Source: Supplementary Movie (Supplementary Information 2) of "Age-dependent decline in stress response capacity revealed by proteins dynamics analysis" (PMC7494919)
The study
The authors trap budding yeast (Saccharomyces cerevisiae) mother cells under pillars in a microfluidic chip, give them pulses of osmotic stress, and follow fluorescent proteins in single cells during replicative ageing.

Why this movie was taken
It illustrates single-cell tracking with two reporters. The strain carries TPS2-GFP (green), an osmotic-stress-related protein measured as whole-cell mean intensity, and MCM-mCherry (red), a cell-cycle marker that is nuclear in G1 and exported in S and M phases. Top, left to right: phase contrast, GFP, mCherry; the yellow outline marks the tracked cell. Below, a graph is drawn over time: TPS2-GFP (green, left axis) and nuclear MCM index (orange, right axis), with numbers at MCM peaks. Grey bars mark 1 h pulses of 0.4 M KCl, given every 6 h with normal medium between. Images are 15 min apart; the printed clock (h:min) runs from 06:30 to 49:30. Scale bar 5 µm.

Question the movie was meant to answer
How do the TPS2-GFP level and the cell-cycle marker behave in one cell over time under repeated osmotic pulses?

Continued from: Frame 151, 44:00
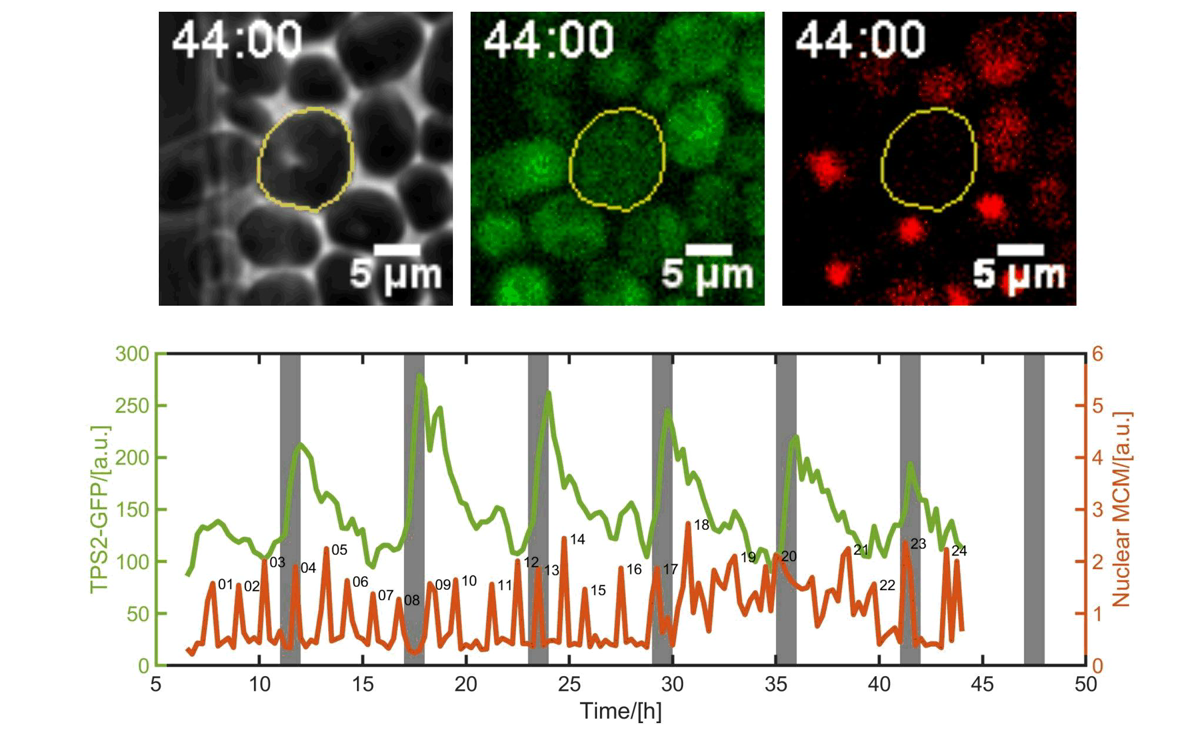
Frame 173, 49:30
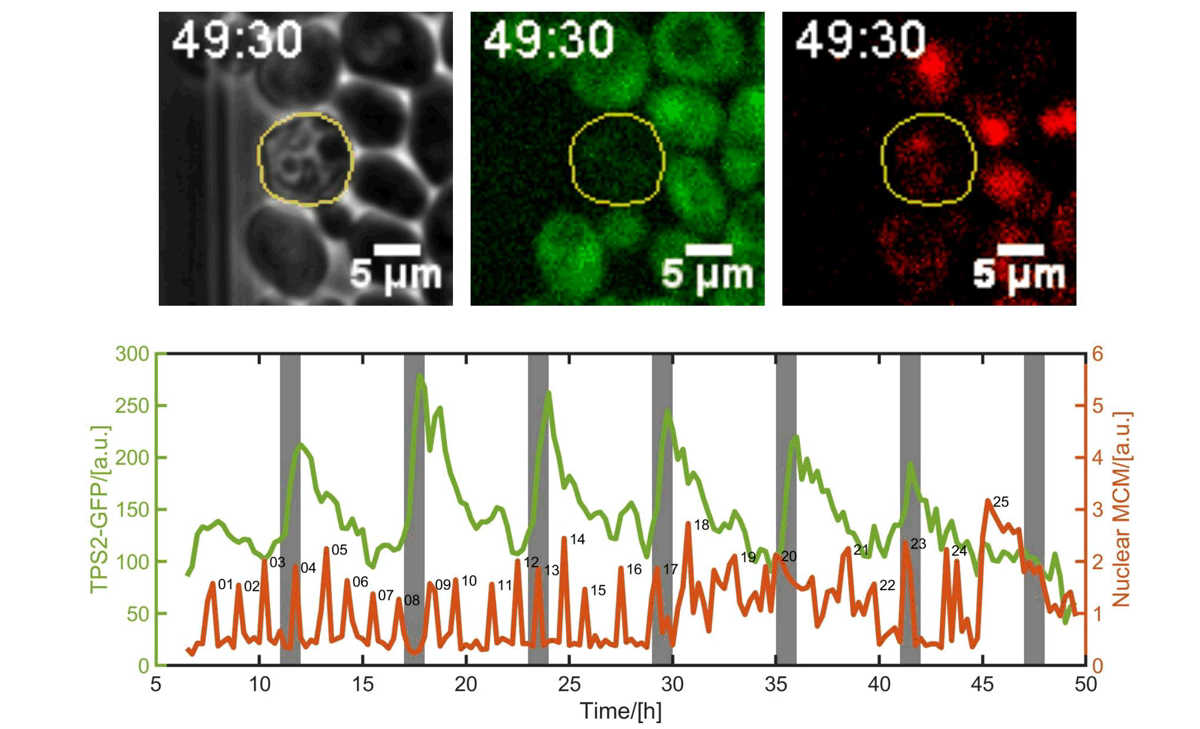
The old mother stops cycling, fails to respond to the seventh pulse and then apparently dies. MCM re-enters her nucleus by 45:00 and gives the highest peak of the movie (25, about 3.2), but unlike the earlier brief entries it stays there, with the index still near 2.6 at 46:45. This suggests a terminal arrest with low CDK activity, probably G1-like, and it begins about 2 h before the salt. The MCM patch grows irregular and then fades, mostly between 47:30 and 48:15, without spreading evenly through the cell, which looks more like nuclear deterioration or protein loss than S-phase export.

During the pulse her TPS2-GFP stays near 100 or below while neighbours brighten strongly and the gaps between cells widen, so the salt arrived and the failure is hers. Her own area falls only about 5%. This completes the decline in her responses; an enlarged vacuole alone would not hide induction so fully. A brief rise to about 108 after the pulse is within her usual wobble.

She reaches her largest outlined size at 48:45; TPS2 then halves within one frame, from about 92 to 45 at 49:00. By 49:15 her interior is granular and vesicle-filled, and by 49:30 her outline is about a quarter smaller, while some MCM remains in an irregular patch. A ruptured membrane that leaks soluble cytoplasm but leaves nuclear protein behind probably explains this. Salt and the swelling after its removal may have hastened death, but arrest came first.

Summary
A budding yeast mother imports the replicative helicase MCM into her nucleus after mitosis and exports it as S phase begins, so each brief nuclear entry marks a division. Salt draws water out of her; in other work this activates Hog1 and stress genes, which probably raise TPS2, a trehalose-synthesis enzyme.

The tracked cell was a bud at 06:30, had its first G1 near 07:30 and then cycled about every 75 min. At each pulse onset the gaps between cells widened at once, and her outlined area fell by 3–13%, usually recovering within the hour. The first pulse raised TPS2-GFP from about 125 to 212 by 12:00, after a lag and while her size recovered. It returned to baseline by 15:30 while she kept dividing. Later maxima were 280, 262, 245, 220 and 193. From 29 to 38 h her cycles averaged about 90 min (60–120), with little visible MCM; later ones took about 2–3 h. A bright nuclear MCM signal appeared at 41:15, and from 45:00 MCM stayed nuclear, suggesting terminal arrest. She failed to respond to the seventh pulse; TPS2 was lost abruptly at 49:00, and by 49:30 she looked dead.

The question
The movie answers it well for this cell. Six pulses each gave a rapid, reversible TPS2 rise, strongest at the second and weaker thereafter, and the seventh gave none although neighbours responded. MCM entries are regular to about 25 h and pulses delay them by no more than about one 15 min frame. From 30:30 to 39:45 the plotted index is inflated by neighbours' nuclei touching her edge, but compact nuclei are visible inside her at 31:00, 32:45, 34:00, 35:00, 36:45 and 38:00 (31:00, 36:45 and 38:00 faintly). The images therefore support about 26 nuclear entries, including the first after birth and the terminal one; the 25 printed labels are close, but skip two and include at least one without a nucleus. One cell cannot separate ageing from accumulated stress.

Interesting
First, nuclear MCM persisted from 45:00, about 2 h before the last pulse. This could mean a terminal low-CDK, G1-like arrest that precedes loss of the stress response. I am moderately confident; adding Whi5 and a budding marker, and ageing cells without salt, would test it. The brighter nuclear MCM from 41:15 might reflect extra origins on rDNA circles, which is only a guess; an rDNA-circle marker would test it.

Second, the timing of a pulse within the cycle may matter. The three nuclear entries seen in the first 15 min of a pulse (29:00, 35:00, 41:15) lasted two or three frames, whereas most others, including two later in a pulse (11:45, 23:30), lasted one. A brief Hog1-dependent hold on G1 exit, through Sic1 and Cip1 (PMC7209309), would explain this. Confidence is low with three events in an ageing cell; imaging every 2–3 min and comparing many cells caught in G1 or in S–M would settle it.

Third, TPS2-GFP lost half or more of its excess within about an hour of the first pulse and within 45 min of the third, faster than dilution by small buds predicts. Degradation, swelling or vacuole growth could contribute; the cells do swell back as salt leaves. I am fairly sure of the speed but not the cause; a cycloheximide chase and cytoplasm-only measurements with a vacuole marker would distinguish them.

